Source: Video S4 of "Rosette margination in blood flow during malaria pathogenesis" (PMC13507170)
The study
The authors use 2D simulations and microfluidic experiments to ask how red blood cells infected with Plasmodium falciparum, alone or in rosettes (one infected cell with two or more healthy red cells stuck to it), are distributed across a channel in blood flow.

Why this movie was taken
It is an example of the flow chamber experiments. Cultured human red cells, including cells infected with a rosetting strain, are perfused through a straight channel (17 mm long, 1 mm wide, 0.1 mm high) at a wall shear stress of 0.05 Pa. Single greyscale panel with a round field of view, apparently brightfield (used for low hematocrit), 63× objective. No label marks infected cells or rosettes. Hematocrit, height in the channel and flow direction are not given for this clip. Recordings were made at 250–1000 frames per second; this clip's rate is not stated and no clock is printed. Scale bar 10 µm.

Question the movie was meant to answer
Are rosettes present under flow, and how do they behave and where do they lie in the channel?

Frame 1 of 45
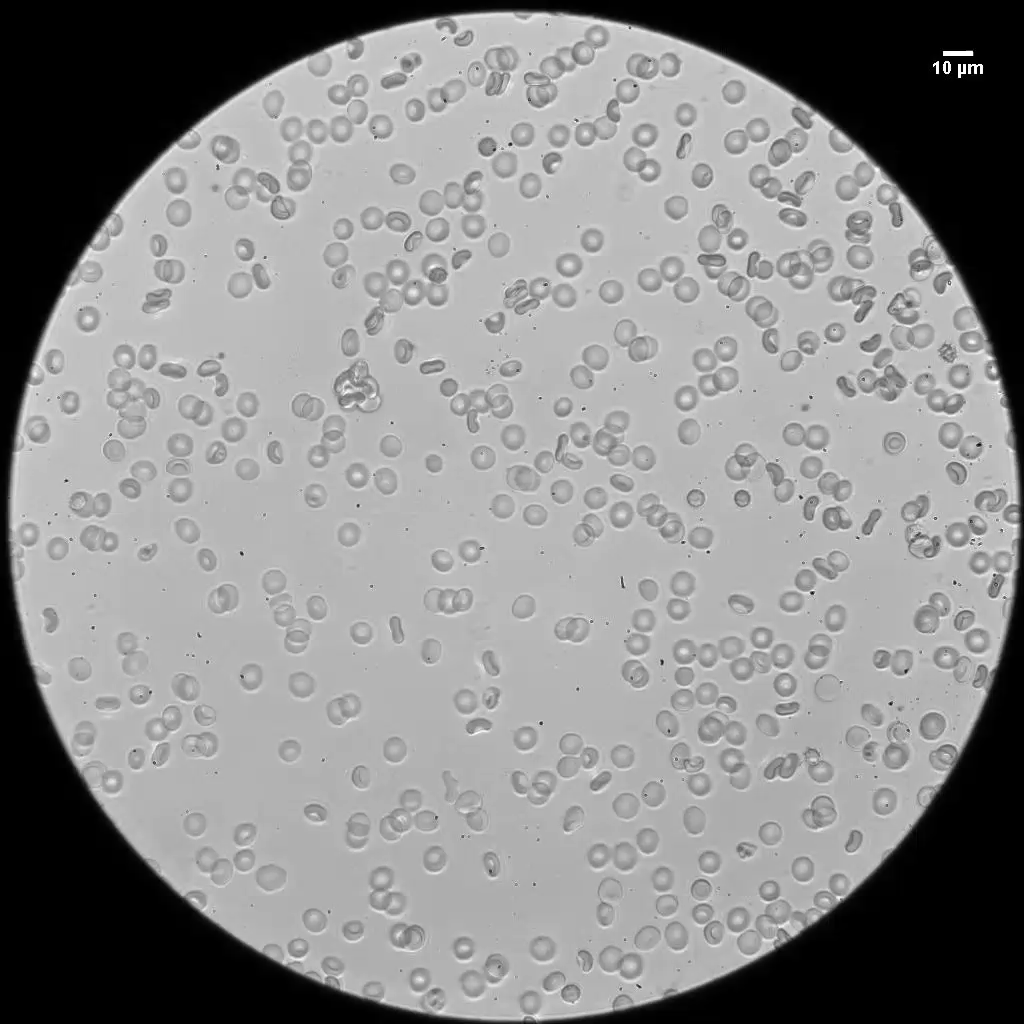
Human red cells, some carrying *Plasmodium falciparum*, are suspended in a shallow chamber that mimics slow flow in a small vessel. Healthy red cells are flexible biconcave discs that tumble, roll or deform under shear. As the parasite matures, it stiffens its host cell and exports adhesins, notably PfEMP1. In other work, PfEMP1 on rosetting strains binds receptors on uninfected cells, such as complement receptor 1, A/B blood group sugars (PMC3395597) and heparan sulfate (PMC4351205). The experiment asks whether these bonds hold under a wall shear stress of 0.05 Pa, and where the resulting clusters travel.

Here the suspension is dilute and most cells are single discs about 8 µm across. Many lie face-on with a central dimple and others edge-on, so orientations are mixed. Many pairs and short groups merely overlap in projection, which does not prove adhesion. A compact, crumpled clump left of and above centre, and tangled groups toward the right edge, are better rosette candidates. Dark specks lie in clear fluid as well as over cells, so many are probably debris; some could be hemozoin, the parasite's pigment, but without a label infection is unconfirmed. A spiky echinocyte and a few small, round, dense cells probably reflect culture ageing or stress. One still frame cannot show motion, bond strength or margination.

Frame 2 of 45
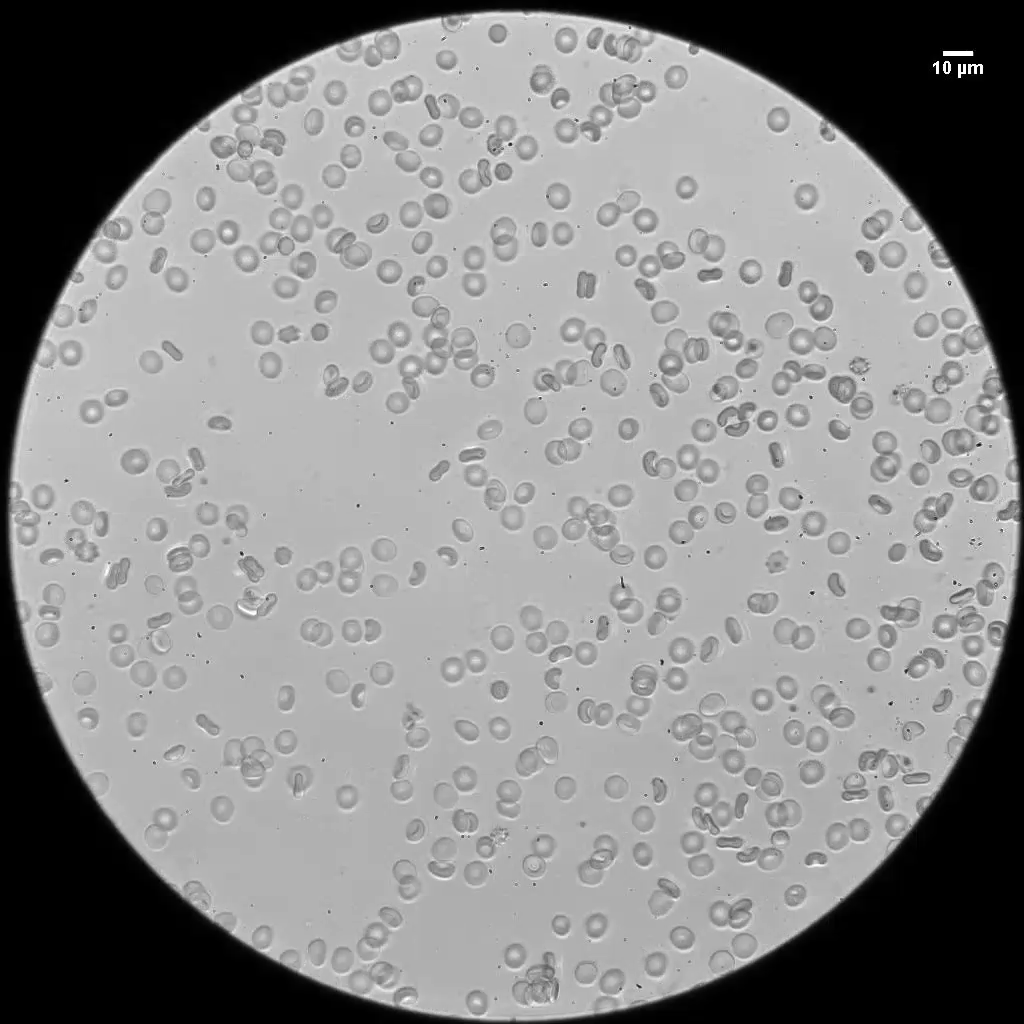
The red cells seen here belong to another moment of the recording, so frame 1 does not lead into this scene. No arrangement of cells carries over, while small specks and a short dark rod keep their places, so the view is the same. The change between the two frames therefore says nothing about the direction or speed of flow, or about adhesion to the chamber wall, and the fate of the crumpled clump cannot be read from it.

The cells again mix face-on and edge-on discs, as expected if shear is turning them. They are spread unevenly, with a large cell-poor area left of centre. Three groups are rosette candidates. A tight group lies at the lower edge, three curved cells surround a small gap right of centre, and left of centre a crumpled, granular cell has two edge-on discs pressed against it. One infected cell with two healthy discs would meet the study's definition, but chance overlap remains possible for all three.

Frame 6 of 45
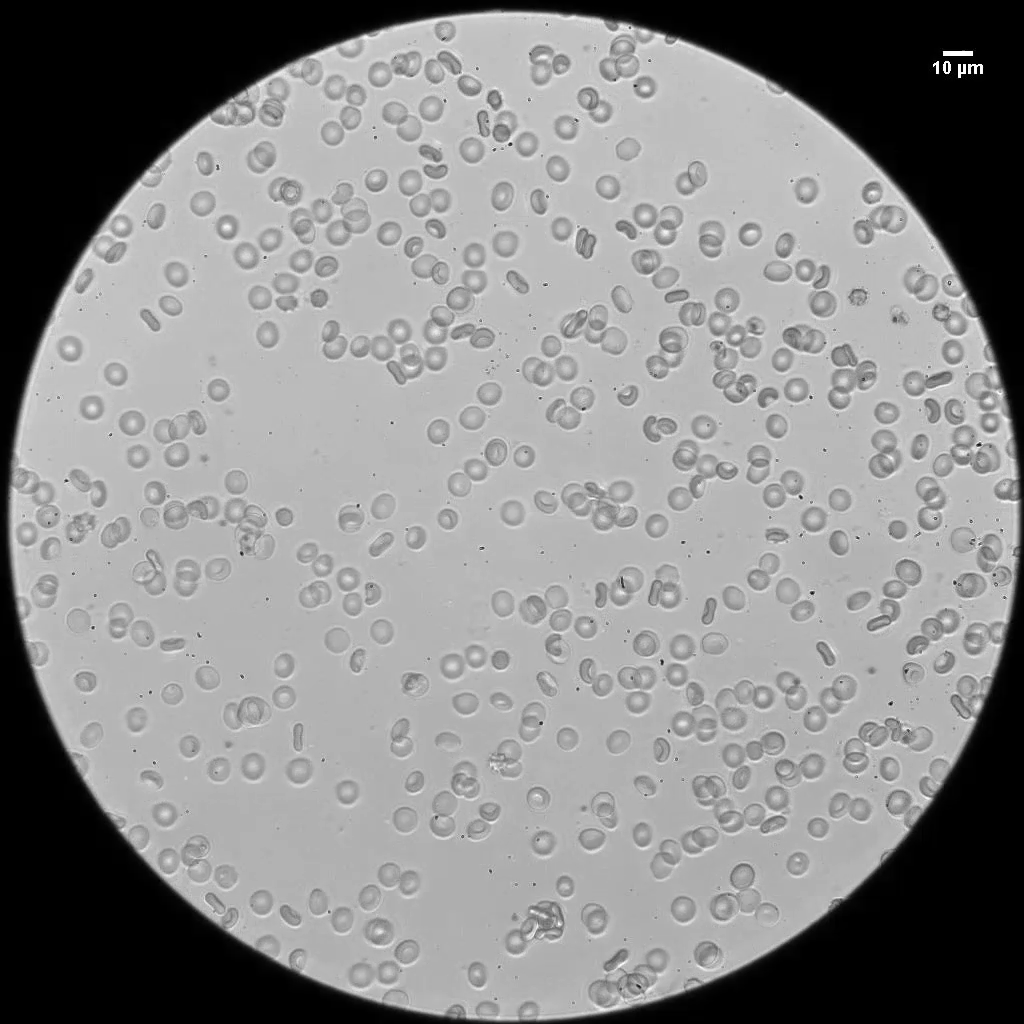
The flow carries the red cells in one direction, toward the top of the field, but at very different speeds, as expected when laminar flow is slow beside a wall and faster away from it. Some face-on discs creep less than about 2 µm while a spiky cell in the right half travels about 22 µm. The slow cells probably lie close to the floor after settling, though weak adhesion could also hold them back.

The tight group at the lower edge is now a stronger rosette candidate. It moves about 20 µm as one unit, keeping pace with the faster cells, so it is not anchored and probably rides off the wall. Its members shift but do not scatter. Left of centre, the granular cell also moves about 19 µm, keeping a disc against its side as it crosses slower discs. The three curved cells right of centre stay together too, with more overlap, yet sharing one flow layer could explain that. Shear turns free cells as well: a crenated cell below them swings from face-on to edge-on. Infection and adhesive bonds remain unproven.

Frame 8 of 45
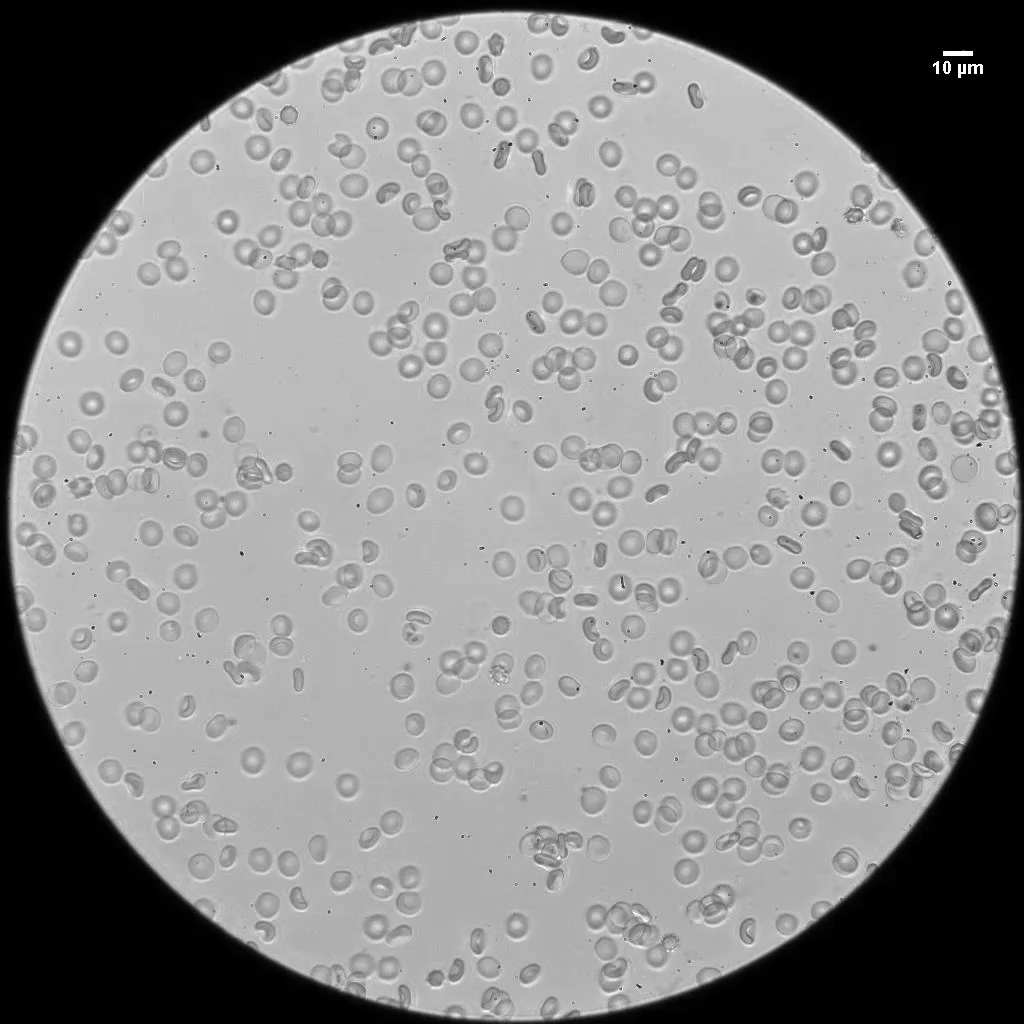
The compact cluster near the lower edge keeps travelling as a unit while shear turns it and rearranges its members. It covers about 24 µm, against less than 2 µm for the slowest face-on discs. Its tangle of mostly edge-on cells opens into cells packed around a small centre, as expected if flexible red cells are held at a shared contact. A disc overlapping its trailing edge falls behind, so that cell was not firmly bound; a free cell alongside keeps pace, so the cluster probably shares its flow layer.

The granular cell left of centre also advances a little over 20 µm with pale discs still against it, making this a second, smaller rosette candidate. By contrast, an overlapping group just right of centre comes apart: some cells move on while one disc barely moves, showing that they lay at different heights or were only weakly attached.

The crenated cell seen edge-on earlier now turns its face back, consistent with tumbling. Neither candidate's infection can be confirmed, and projection alone cannot establish margination.

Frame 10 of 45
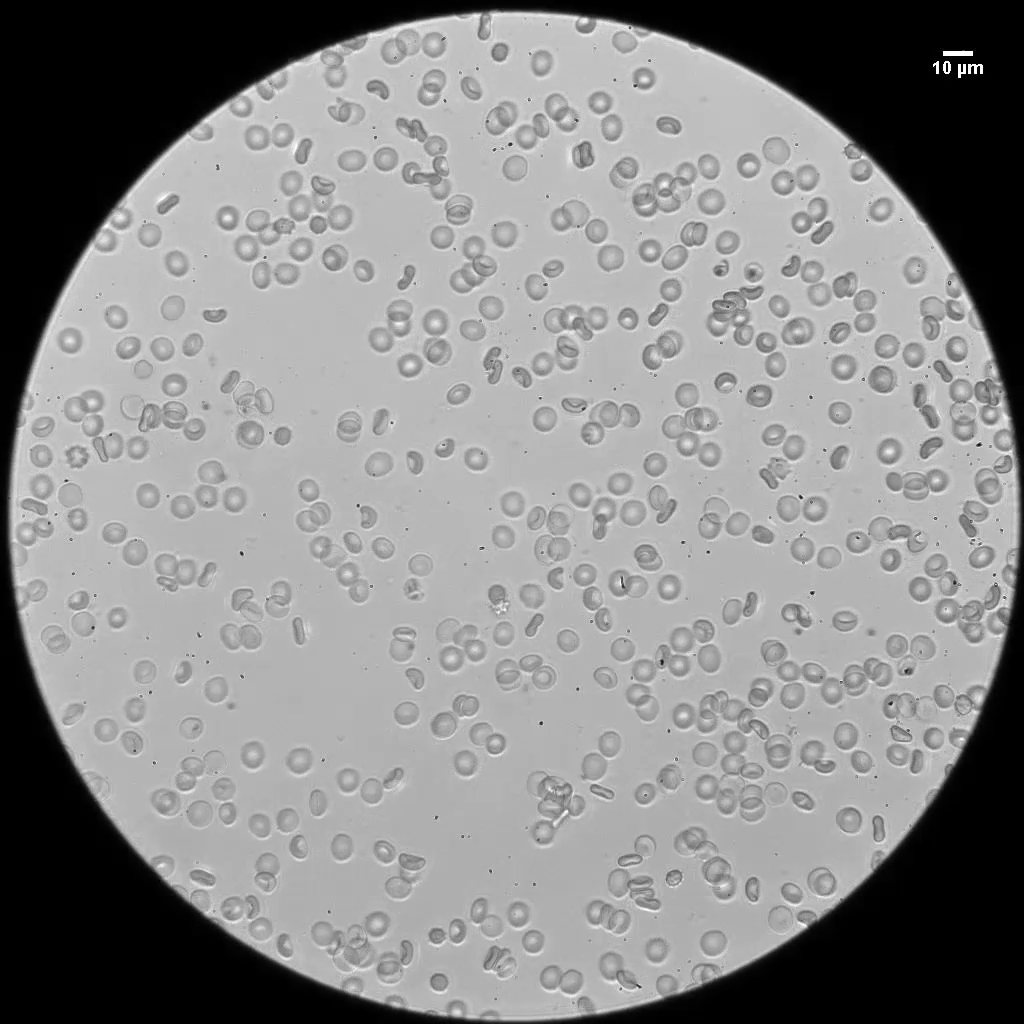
The compact rosette candidate near the lower edge stays together under shear, travelling about 17 µm as its cells shift around one another. The free disc beside it covers a similar distance but swings from face-on to edge-on, so flow reorients single cells even when they keep the cluster's pace. Lasting cohesion favours adhesion, though it does not prove an infected cell at the centre.

The smaller candidate, left of centre, also holds. Its granular cell and two pale discs move about 22 µm together, while a disc that overlapped them lags at roughly 12 µm and was therefore only crossed. A dark granule inside the central cell travels with it, so it is not fixed debris and could be hemozoin. Elsewhere, a faster crenated cell catches up with a dense round cell, showing how overlaps arise without binding.

In the right half, two small cells also keep their dark centres as they move about 10 µm. Those spots could likewise be hemozoin, although cell shape and focus could also darken them.

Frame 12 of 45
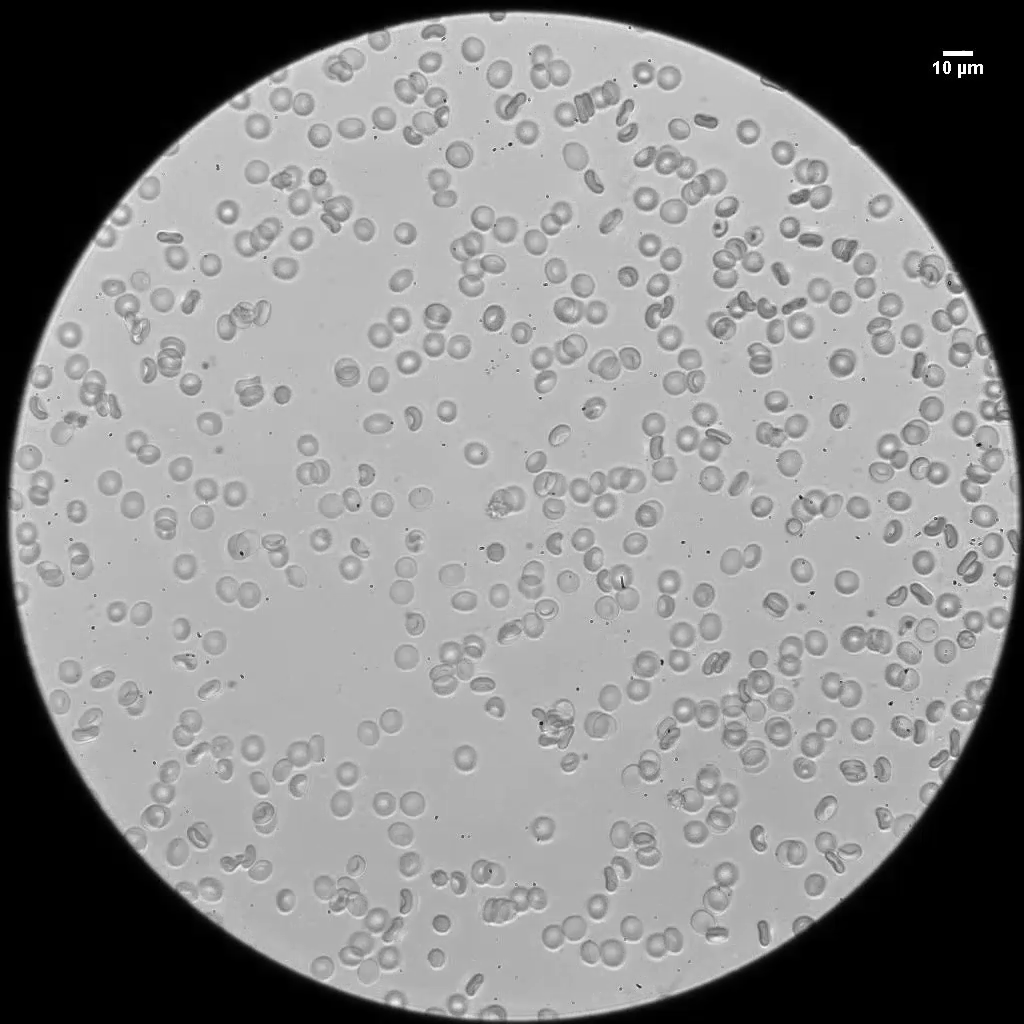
The compact rosette candidate holds together for another 23 µm or so, even as shear turns it and its edge-on cells swing to new positions around the dense core. A face-on disc under its trailing edge barely moves and is left behind, so that contact was only overlap. Cohesion through repeated turning favours bonds within the core, though infection remains unproven.

Left of centre, the smaller candidate travels nearly 30 µm as a trio: the granular cell, one disc overlapping it and one at its flank. An outlying neighbour covers only about 18 µm and drops back. One infected cell with two healthy discs would fit the study's definition of a rosette, although three cells sharing a flow layer could look alike for a time.

The crenated cell that caught the dense round cell now passes it, moving about 33 µm against 13 µm, so they did not bind. In the right half, a stack of edge-on cells opens into separate discs, probably also chance overlap. The two small cells there keep their dark centres, so hemozoin remains possible.

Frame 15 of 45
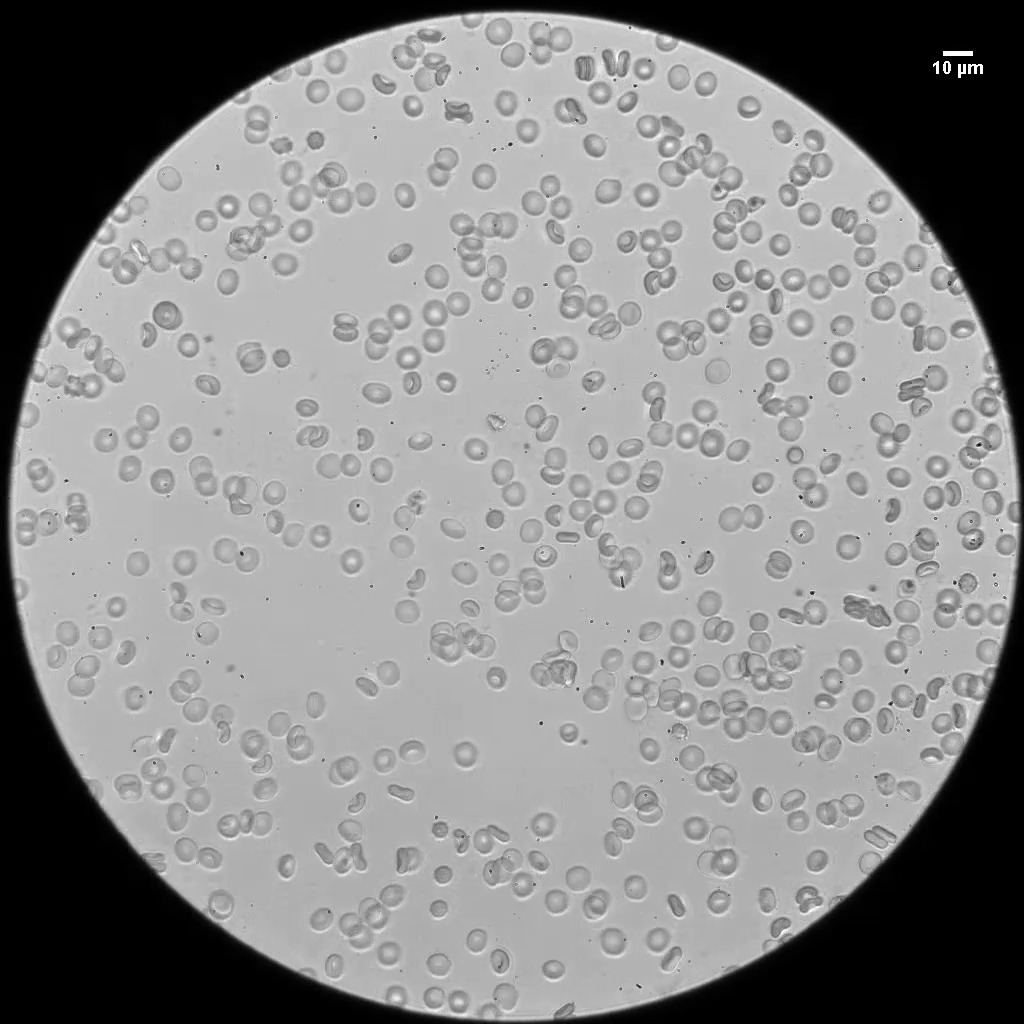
The compact rosette candidate survives another stretch of shear, advancing about 20 µm while its members rearrange: one now stands out at the leading side and the others fold over the core. It also draws away from the small disc behind it, which covers only about 10 µm, so the cluster is still carried freely and not held at the wall.

A different kind of grouping appears in the right half. Overlapping cells there turn into stacks of edge-on discs lying flank to flank, moving about 10–14 µm, and a similar stack near the top keeps its form. Such stacks resemble rouleaux, in which red cells pack face to face without a parasite. Chance alignment in shear is also possible, so cohesion alone does not identify a rosette.

The smaller candidate's granular cell moves about 24 µm onto slower discs, and both partner discs come with it: all three turn edge-on together, then close into a tight knot, while the former neighbour stays behind. Keeping the same partners through a turn favours bonds. Elsewhere, a crenated cell leaves the disc it overlapped, showing no lasting bond.

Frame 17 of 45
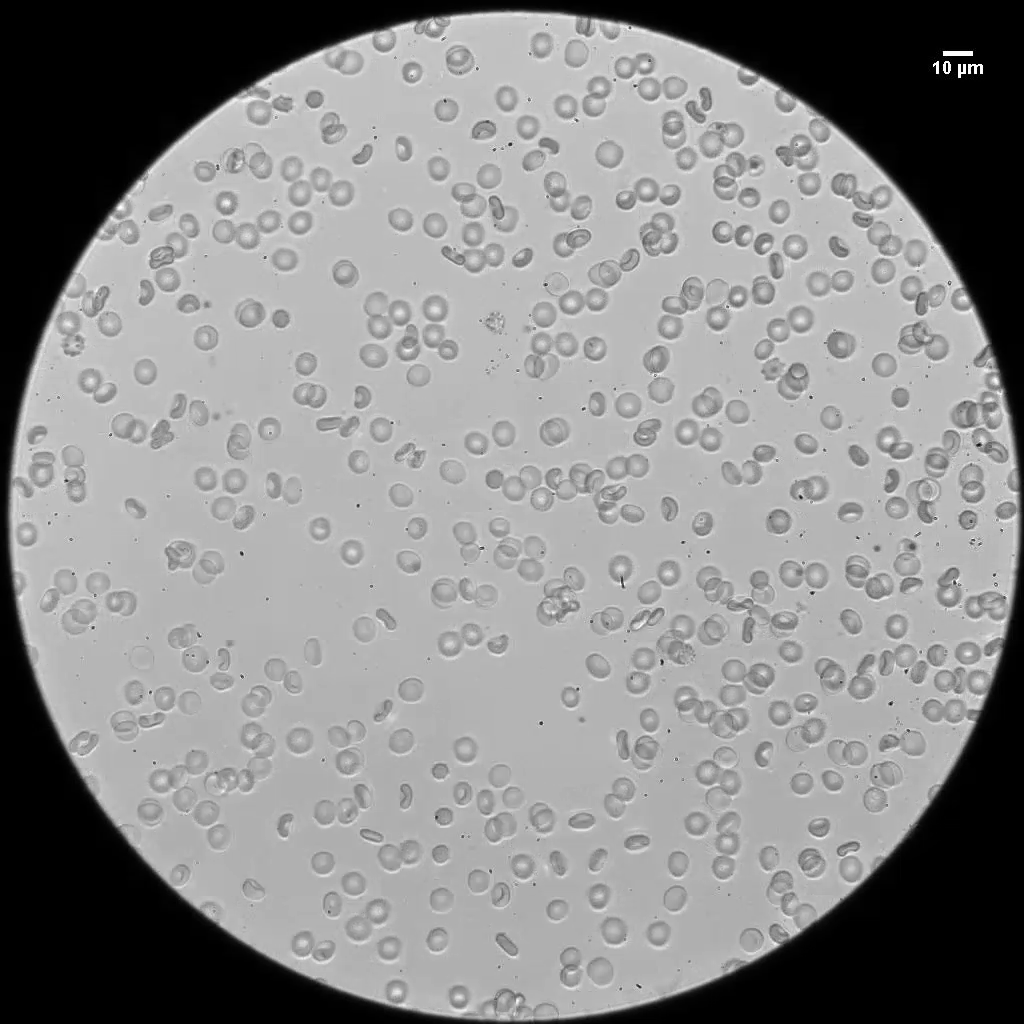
Shear separates loose groupings while the compact rosette candidate stays together. The cluster, now near the centre of the lower half, advances about 21 µm as a tight, turning tangle. Just beside it, a group of comparable size comes apart: several cells move on about 16 µm while two face-on discs scarcely move. That group was probably a chance overlap of cells at different heights, so the contrast strengthens the case for real bonds in the cluster, though not for an infected centre.

In the upper left, the granular cell of the smaller candidate runs clear of the slow discs it had crossed, covering about 27 µm with at least one partner disc still at its flank.

The edge-on stacks in the right half turn to show overlapping faces. The larger divides into two neighbouring clumps after about 11 µm, while a smaller one stays bunched. This weakens my rouleau reading for the larger stack, although loose face-to-face contact remains possible.

Nearby, a small dense cell travels about 27 µm and runs onto discs moving about 14 µm, making a new apparent clump without evidence of adhesion.

